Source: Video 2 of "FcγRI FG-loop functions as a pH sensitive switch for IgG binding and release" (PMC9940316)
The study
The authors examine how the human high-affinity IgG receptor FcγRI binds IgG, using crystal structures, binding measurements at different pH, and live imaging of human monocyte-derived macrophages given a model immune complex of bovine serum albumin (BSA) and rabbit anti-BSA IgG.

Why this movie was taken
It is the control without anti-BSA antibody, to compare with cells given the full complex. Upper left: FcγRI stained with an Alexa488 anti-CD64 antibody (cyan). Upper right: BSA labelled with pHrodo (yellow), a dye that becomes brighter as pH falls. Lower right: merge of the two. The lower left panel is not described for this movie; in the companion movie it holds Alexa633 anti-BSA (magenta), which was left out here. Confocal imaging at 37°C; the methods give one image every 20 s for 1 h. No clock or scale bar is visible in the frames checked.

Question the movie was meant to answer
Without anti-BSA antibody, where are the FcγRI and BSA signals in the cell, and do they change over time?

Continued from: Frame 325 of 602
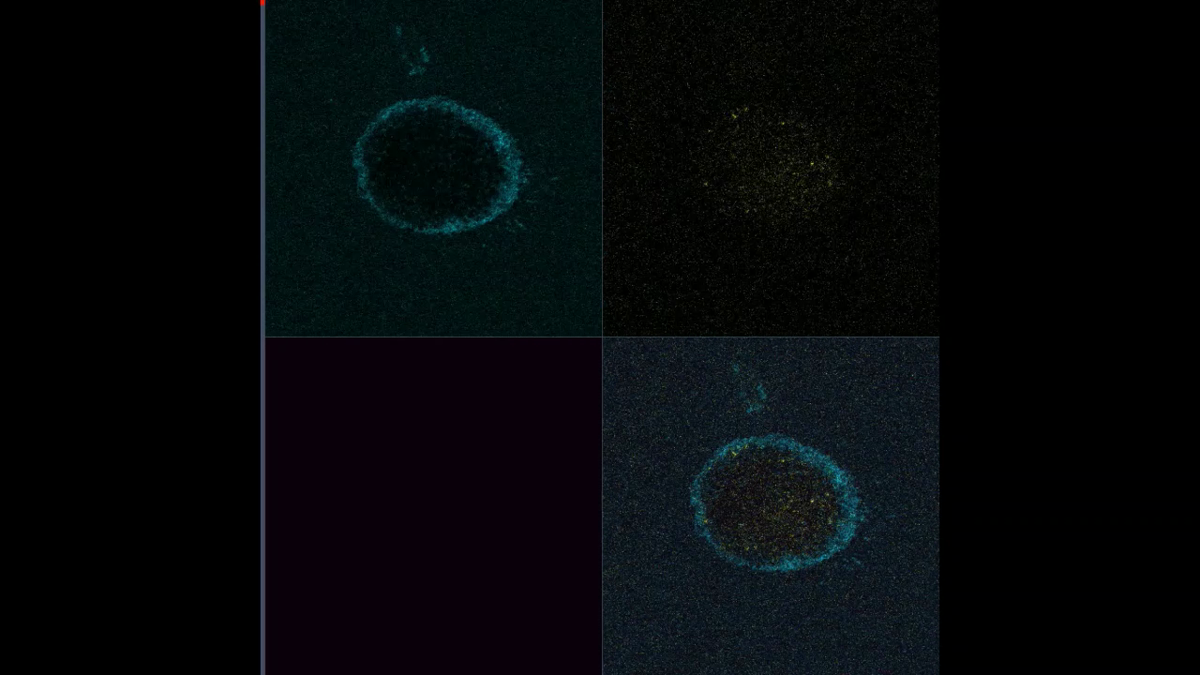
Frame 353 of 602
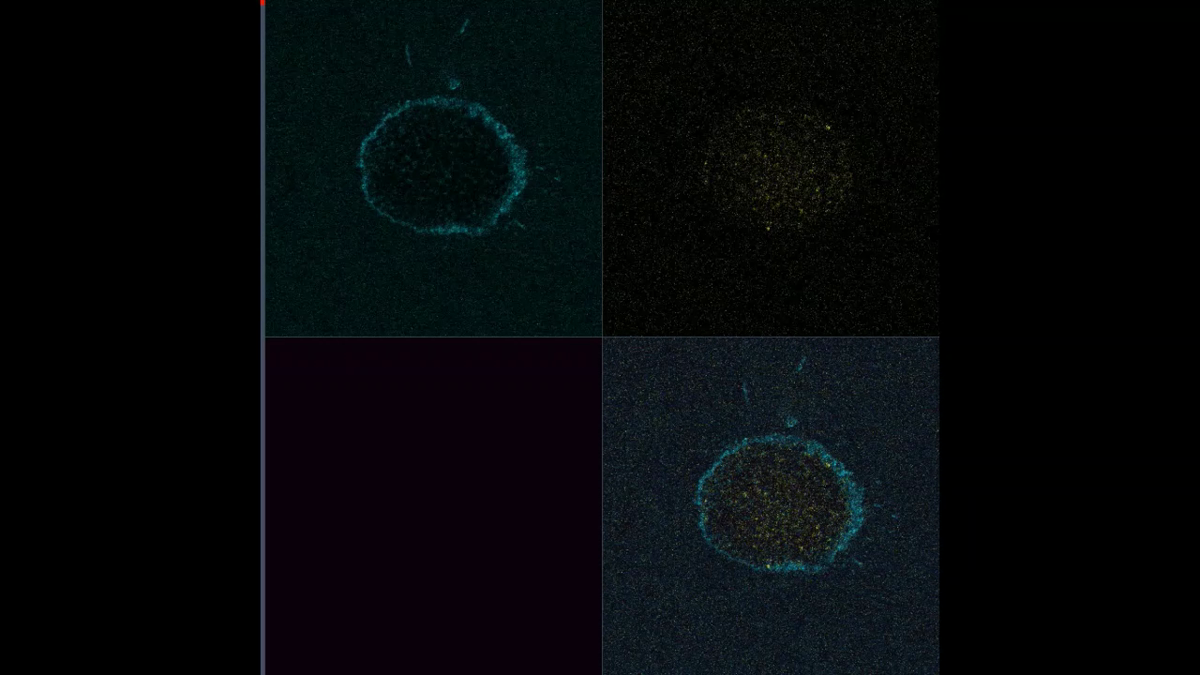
The macrophage thins its FcγRI-bearing margin, most clearly opposite the pointed end and along the adjoining flank, while the pointed-end side stays thick and folded. The overall outline changes little, so ruffles probably subside locally without the whole cell contracting. An optical section through steeper membrane would also narrow the rim. Faint anti-CD64 speckle becomes more visible inside, perhaps small endosomes from basal or antibody-driven turnover, but no large receptor compartment forms.

The group of BSA-bearing vesicles under one flank lasts longer than most earlier puncta, briefly lining up along the rim before shrinking to a single spot and disappearing. Another spot then appears beneath the folded margin and remains to the close. Neither site shows matching FcγRI enrichment. The pHrodo haze fills more of the cell and looks slightly stronger, consistent with slow fluid-phase loading, though the section change could expose more cytoplasm.

Outside, the receptor-positive patches break into spots and then thin threads, which fit a neighbour's filopodia or retraction fibres better than broad ruffles.

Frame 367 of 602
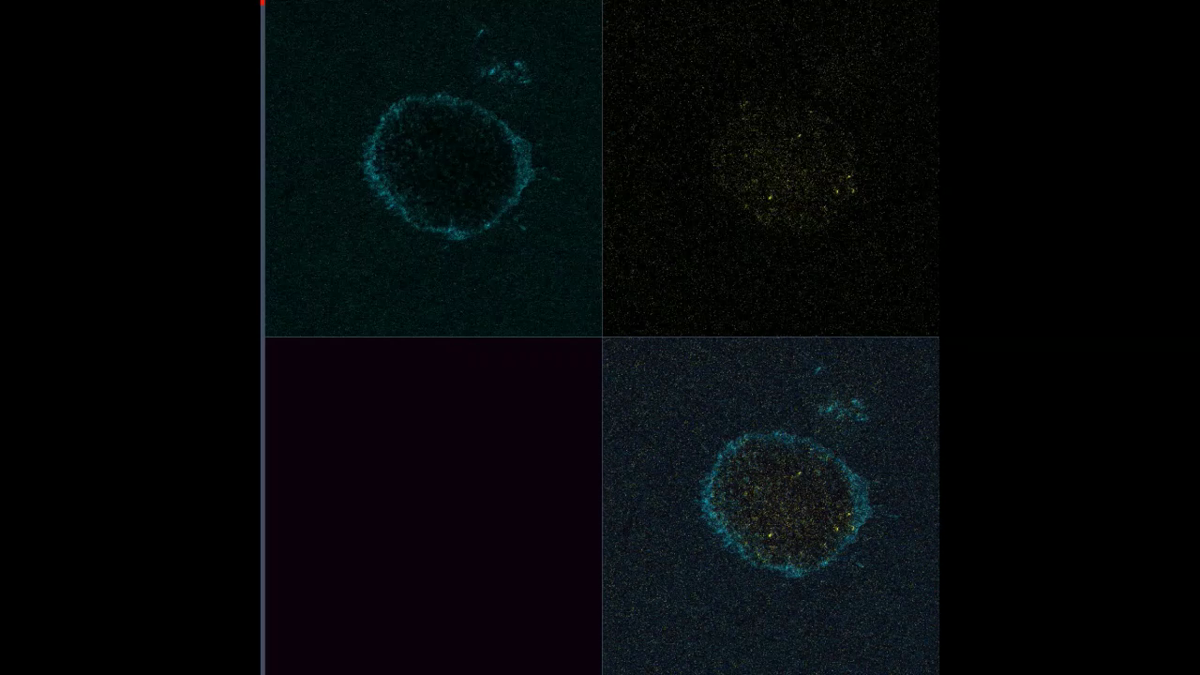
The macrophage pulls in the side opposite the pointed end and packs its FcγRI-bearing membrane there, reversing the recent thinning. Along that side and the adjoining flank the margin retreats by up to a sixth while the anti-CD64 rim becomes much broader and finely fringed; meanwhile the pointed end and its folded flank move slightly outward and their rim thins. Withdrawal on one side paired with spreading on the other fits a small shift of the cell body toward the pointed end, with folds forming where membrane retracts and smoothing where it extends. This uneven exchange argues against a uniform focus change, though tilt could contribute.

The BSA-bearing spot beneath the folded flank fades. Bright puncta then persist as a changing group just inside the pointed end, and another appears deeper in the cell by the close. FcγRI is not enriched at these vesicles, so their nearness to the receptor-rich margin does not show co-uptake. The pHrodo haze dips by a few per cent but stays far above its starting level, so one small dip does not undo the case for slow loading.

Outside, one receptor-positive patch briefly comes up to the rim without clear fusion; the threads and spots then give way to a looser cluster farther off, probably a neighbour's ruffled edge entering the section.

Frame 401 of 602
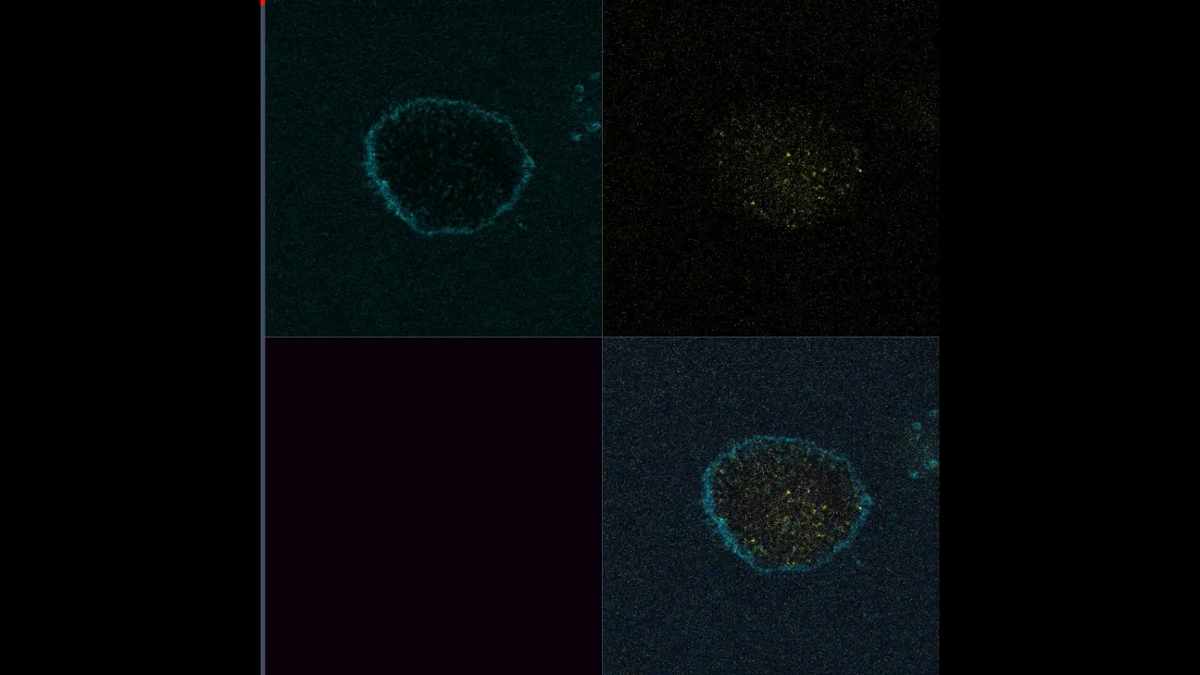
The macrophage now shows more acidic, BSA-bearing vesicles around its centre, still without IgG. A bright pHrodo-BSA spot first sits just inside the rim near the pointed end, then is lost; from mid-interval the central haze strengthens and breaks into many fine puncta. Inward trafficking with further acidification could explain this, but no spot can be followed inward. The rim thins and sharpens over the same period, and fine anti-CD64 speckle inside becomes easier to see, so a change in optical section could contribute to all three.

FcγRI stays mainly at the surface. Its ruffles subside, most clearly around the pointed end, which narrows to a small tip, while the flank opposite keeps the strongest rim. The interior speckle does not gather at the BSA puncta, so co-uptake remains unsupported.

The outside receptor-positive patches travel away as a loose group, accompanied by a very faint pHrodo haze. This supports a motile neighbouring macrophage, itself perhaps holding acidified BSA, over detached membrane.

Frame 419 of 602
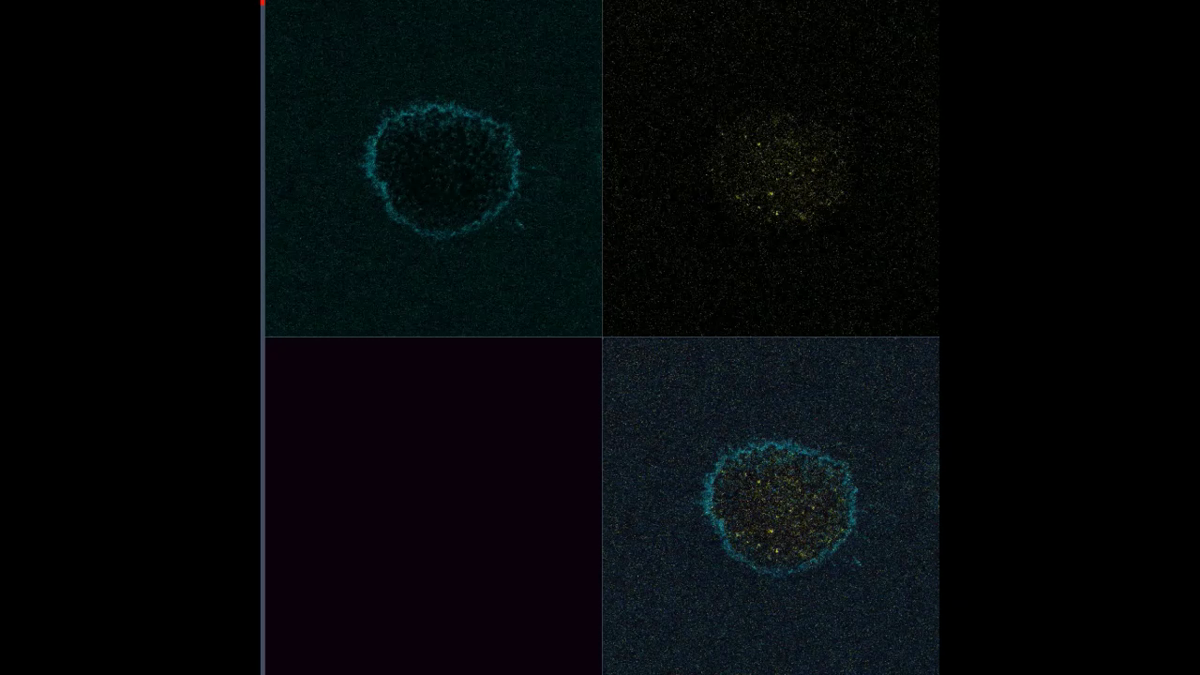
The macrophage withdraws its pointed end, and the cell rounds up. The small tip shortens gradually and by the close is gone, leaving a blunt margin with only faint FcγRI-bearing strands beyond it. A short strand off the adjoining flank stays nearly in place as the edge recedes, as expected of a retraction fibre still attached to the substrate. Meanwhile one flank also draws in and regains a broad, finely fringed anti-CD64 rim, while the flank across the cell, whose margin hardly moves, thins. Local actomyosin retraction that bunches the surface membrane explains this better than a uniform focus shift, though renewed actin ruffling may help to build the fringe.

The BSA-bearing vesicles spread outward from the centre: the cluster loosens and several puncta briefly brighten toward the thinning flank. The central haze eases by less than a tenth while the peripheral haze edges up, so most of the recent gain is kept and redistributed rather than lost. FcγRI still shows no enrichment at these vesicles.

The neighbour's receptor-positive patches leave, return briefly as a curved fold, then disappear again, consistent with exploratory ruffling.

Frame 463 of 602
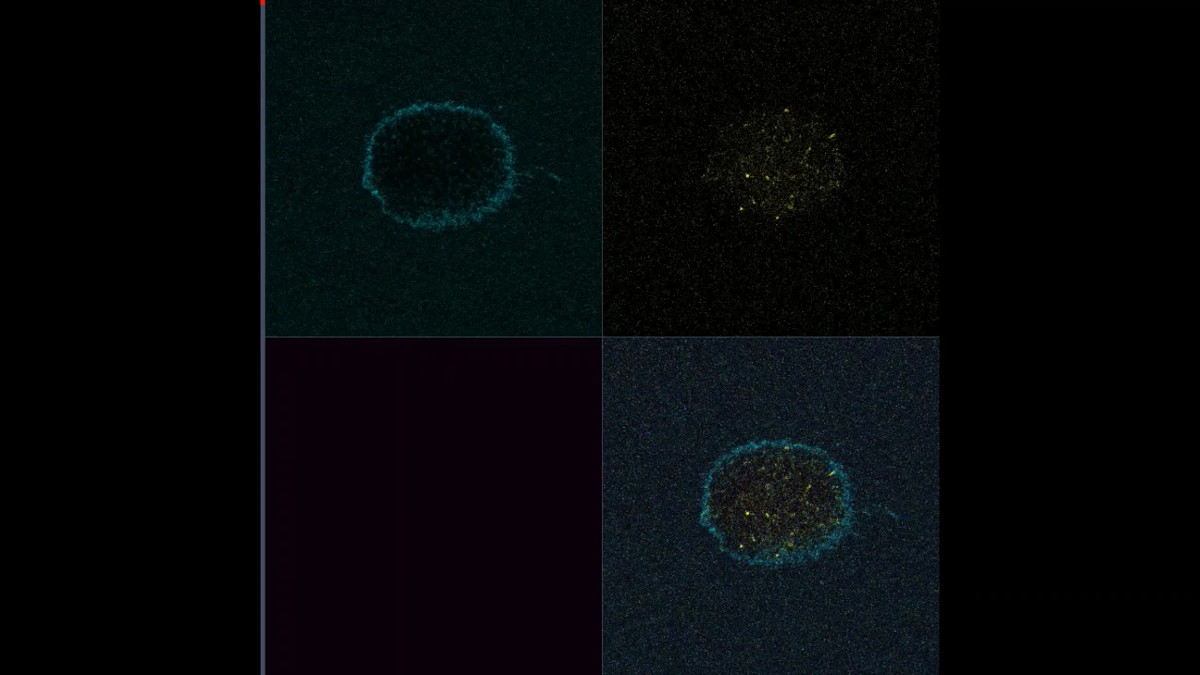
The macrophage moves its FcγRI-rich folds from one flank to the other. The flank that had just regained a broad rim stays thick at first, then thins, while the thin flank opposite draws inward late and becomes broad and patchy, flattening the round cell into an oval. Local retraction that gathers membrane into folds would explain this, though sloping membrane in the section could contribute. The short strand off that flank fades. A longer one beyond the former pointed end becomes clearer; its outer spot lies almost exactly where it has lain since well before that end withdrew, which favours an anchored retraction fibre returning to focus over a new filopodium.

BSA-bearing vesicles thin out by about a third, then return as many fine puncta, ending as scattered bright spots, several just inside the rim. A compact anti-CD64 spot briefly sits beside one such vesicle, but the signals are adjacent rather than coincident, and the BSA spot outlasts it. Co-uptake remains unsupported. The haze recovers and passes slightly beyond its previous level, so slow, IgG-independent loading remains plausible.

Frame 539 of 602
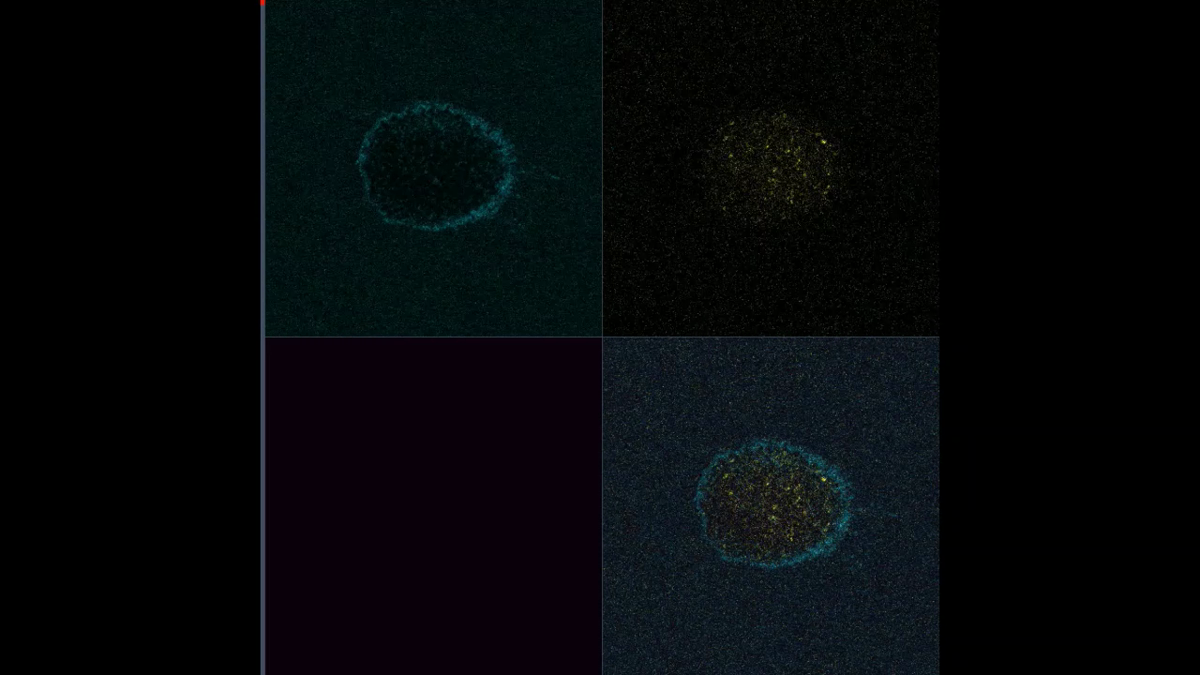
The macrophage first tightens further, reaching an outline about as small as its earlier minimum, and its broad, patchy FcγRI-bearing flank stays thick. It then re-spreads, and that flank moves outward and narrows while the rest of the anti-CD64 rim becomes thin. The thickened band does not vanish: it remains visible along the flank and shifts toward the former pointed end, where the rim broadens again by the close, while the opposite side stays faint and bulges slightly outward. Surface folds forming where the margin draws in and smoothing where it spreads would explain this, though tilt could contribute. The strands beyond the former pointed end fade and later return faintly in much the same place, which favours persistent adherent fibres passing through focus over newly built filopodia.

The few bright BSA-bearing vesicles beneath the rim give way to a denser haze with many fine puncta, mostly central by the close. This haze dips during the contraction, then rises and remains as the rim rethickens, so it need not reflect only a change in optical section; slow, IgG-independent loading gains support. FcγRI still does not gather at these vesicles.

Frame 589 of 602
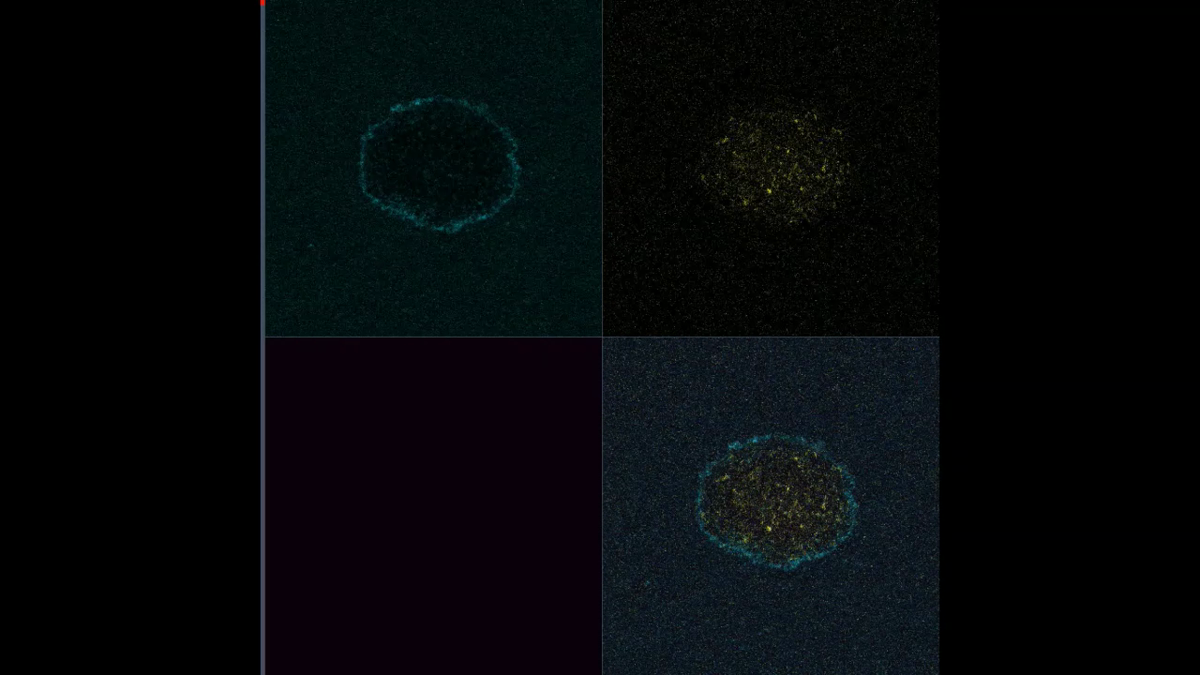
The macrophage keeps adding to its acidic BSA signal through this interval, now spread almost to the inner edge of the FcγRI rim. Because the pHrodo haze and fine puncta increase while individual bright vesicles come and go, and the cell began darker than the medium, slow IgG-independent loading, probably fluid-phase or scavenger-receptor uptake, gains support. Rising autofluorescence or a section exposing more cytoplasm could still contribute.

Bright BSA vesicles first group beneath the former pointed end. One then briefly sits against the opposite rim, and another is bright below the centre at the close. None gathers FcγRI, so contact with the rim remains proximity only.

FcγRI stays at the surface as the thick ruffles at the former pointed end gradually subside and that margin spreads, leaving a thin, slightly wider outline; one flank instead draws in late and rethickens. The strands beyond that end fade too. The rim reaches its weakest level so far, about a third of its starting signal. Ruffle flattening explains part of this, but earlier spreading cost the rim less, so bleaching, antibody loss or internalisation probably adds to it; no large internal receptor compartment appears to replace the lost rim signal.

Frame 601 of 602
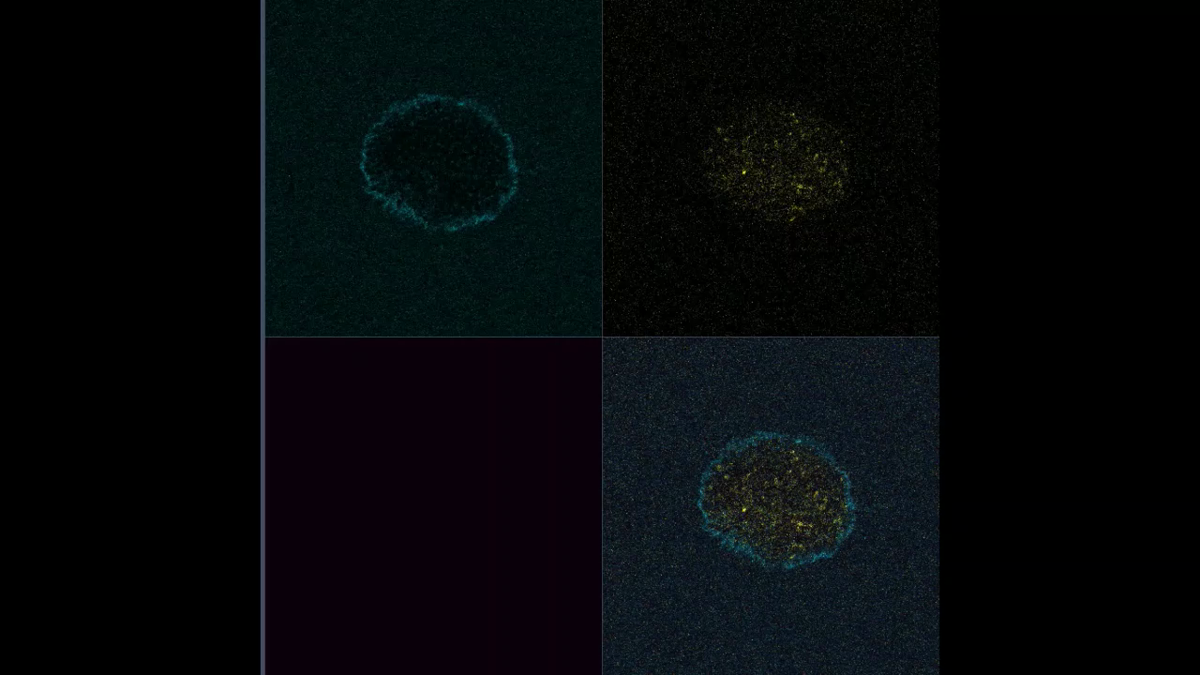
The macrophage is still remodelling its FcγRI-bearing surface as the movie ends, without IgG. The flank that had begun to rethicken draws in slightly and gathers into a broad, folded anti-CD64 rim, while the margin across the cell also widens after a brief fringe of small projections. Local retraction bunching membrane, with renewed actin ruffling opposite, would explain this, although sloping membrane in the section could contribute. The rim regains only a little signal and ends near 40% of its starting total, so a lasting loss of bound antibody signal, through bleaching, dissociation or receptor turnover, probably lies beneath the local changes.

Bright BSA-bearing vesicles keep changing position, ending with one compact spot near the folded flank and a looser group on the other side of the cell; none can be tracked between sites. The pHrodo haze stays at its highest level without a clear further rise in this short interval.

Over the whole movie, FcγRI stays mainly at the surface while the cell changes from a pHrodo shadow to a diffusely bright, punctate body, without visible receptor co-clustering. This fits slow, receptor-independent uptake and acidification of BSA; constant autofluorescence cannot explain it, but a rising one is not excluded.

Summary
FcγRI on macrophages captures IgG and, when clustered by immune complexes, drives uptake into acidifying endosomes. BSA alone has no Fc handle for it. No clock is shown; each image is held for three frames, so the file holds about 201 images, or 60–67 min at 18–20 s each. Frame 85 is then near 8–9 min, 125 near 12–14, 325 near 32–36 and 419 near 42–46 min.

Through the whole movie, this macrophage keeps FcγRI mainly at its surface. The receptor-bearing rim thickens where the margin draws in and thins where it spreads, as if membrane were being bunched and smoothed. The cell contracts and re-spreads more than once, its pointed end is withdrawn by frame 419, and its outline ends about a fifth smaller. The rim's total anti-CD64 signal ends near 40% of its start, through bleaching, antibody loss, internalisation, lost ruffles or focus drift. Fine internal speckle rises between frames 53 and 95 but does not keep growing.

In the pHrodo channel the cell begins darker than the medium, matches it by about frame 46 and then brightens, fast until about frame 125 and more slowly, with small dips, to the end. Puncta appear from about frame 60 and become more numerous. This fits slow fluid-phase or scavenger-receptor uptake followed by acidification, but no uptake event was seen.

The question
The movie answers this for one cell. FcγRI stays mainly at the plasma membrane, with faint speckle inside and no lasting receptor-rich compartment (frames 1, 325, 601). pHrodo-BSA is absent from the cell at first (frame 1), then appears as intracellular puncta (frame 125) and a wider haze with puncta (frames 419, 601). So receptor location changes little although its label dims, while intracellular pHrodo signal rises. Bright vesicles sometimes touch the rim but carry no clear FcγRI enrichment; averaged over many interior vesicles, any excess is very faint and mostly matched by control comparisons.

In the companion movie with anti-BSA, bright BSA puncta form early and carry clearly more anti-CD64 at first, around frames 85–125, and anti-BSA collects with them. Its background is displayed much darker, so BSA brightness cannot be compared directly between the movies. The authors' caption says FcγRI could not mediate antigen uptake without antibody; the weak signal here is compatible with that, because uptake by another route is not excluded. One section, and a dye that reports acidity as well as amount, limit the conclusion.

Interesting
1. The macrophage gains pHrodo signal without IgG. Unstimulated human macrophages take up fluid constitutively (PMC4823870), so macropinocytosis could supply it, as could scavenger receptors. I am confident of the rise, unsure of its cause; rising autofluorescence is possible. Test cells without BSA, then dextran co-uptake, EIPA, scavenger-receptor blockade and bafilomycin.

2. Rim thickening goes with local inward movement (frames 307, 367, 481), so bright rims need not mean more receptor. I am confident of the link in this section; sloping membrane could produce it too. Test with z-stacks, a membrane dye, lower light and Fab-labelled controls.

3. Thin FcγRI-bearing strands keep nearly the same places while the cell edge withdraws (from about frame 105 to 545), so retraction fibres are much likelier than new filopodia. They could leave receptor behind or keep it available at a distance. Test with TIRF imaging of integrin, actin and FcγRI, and ask whether added immune complexes bind there.

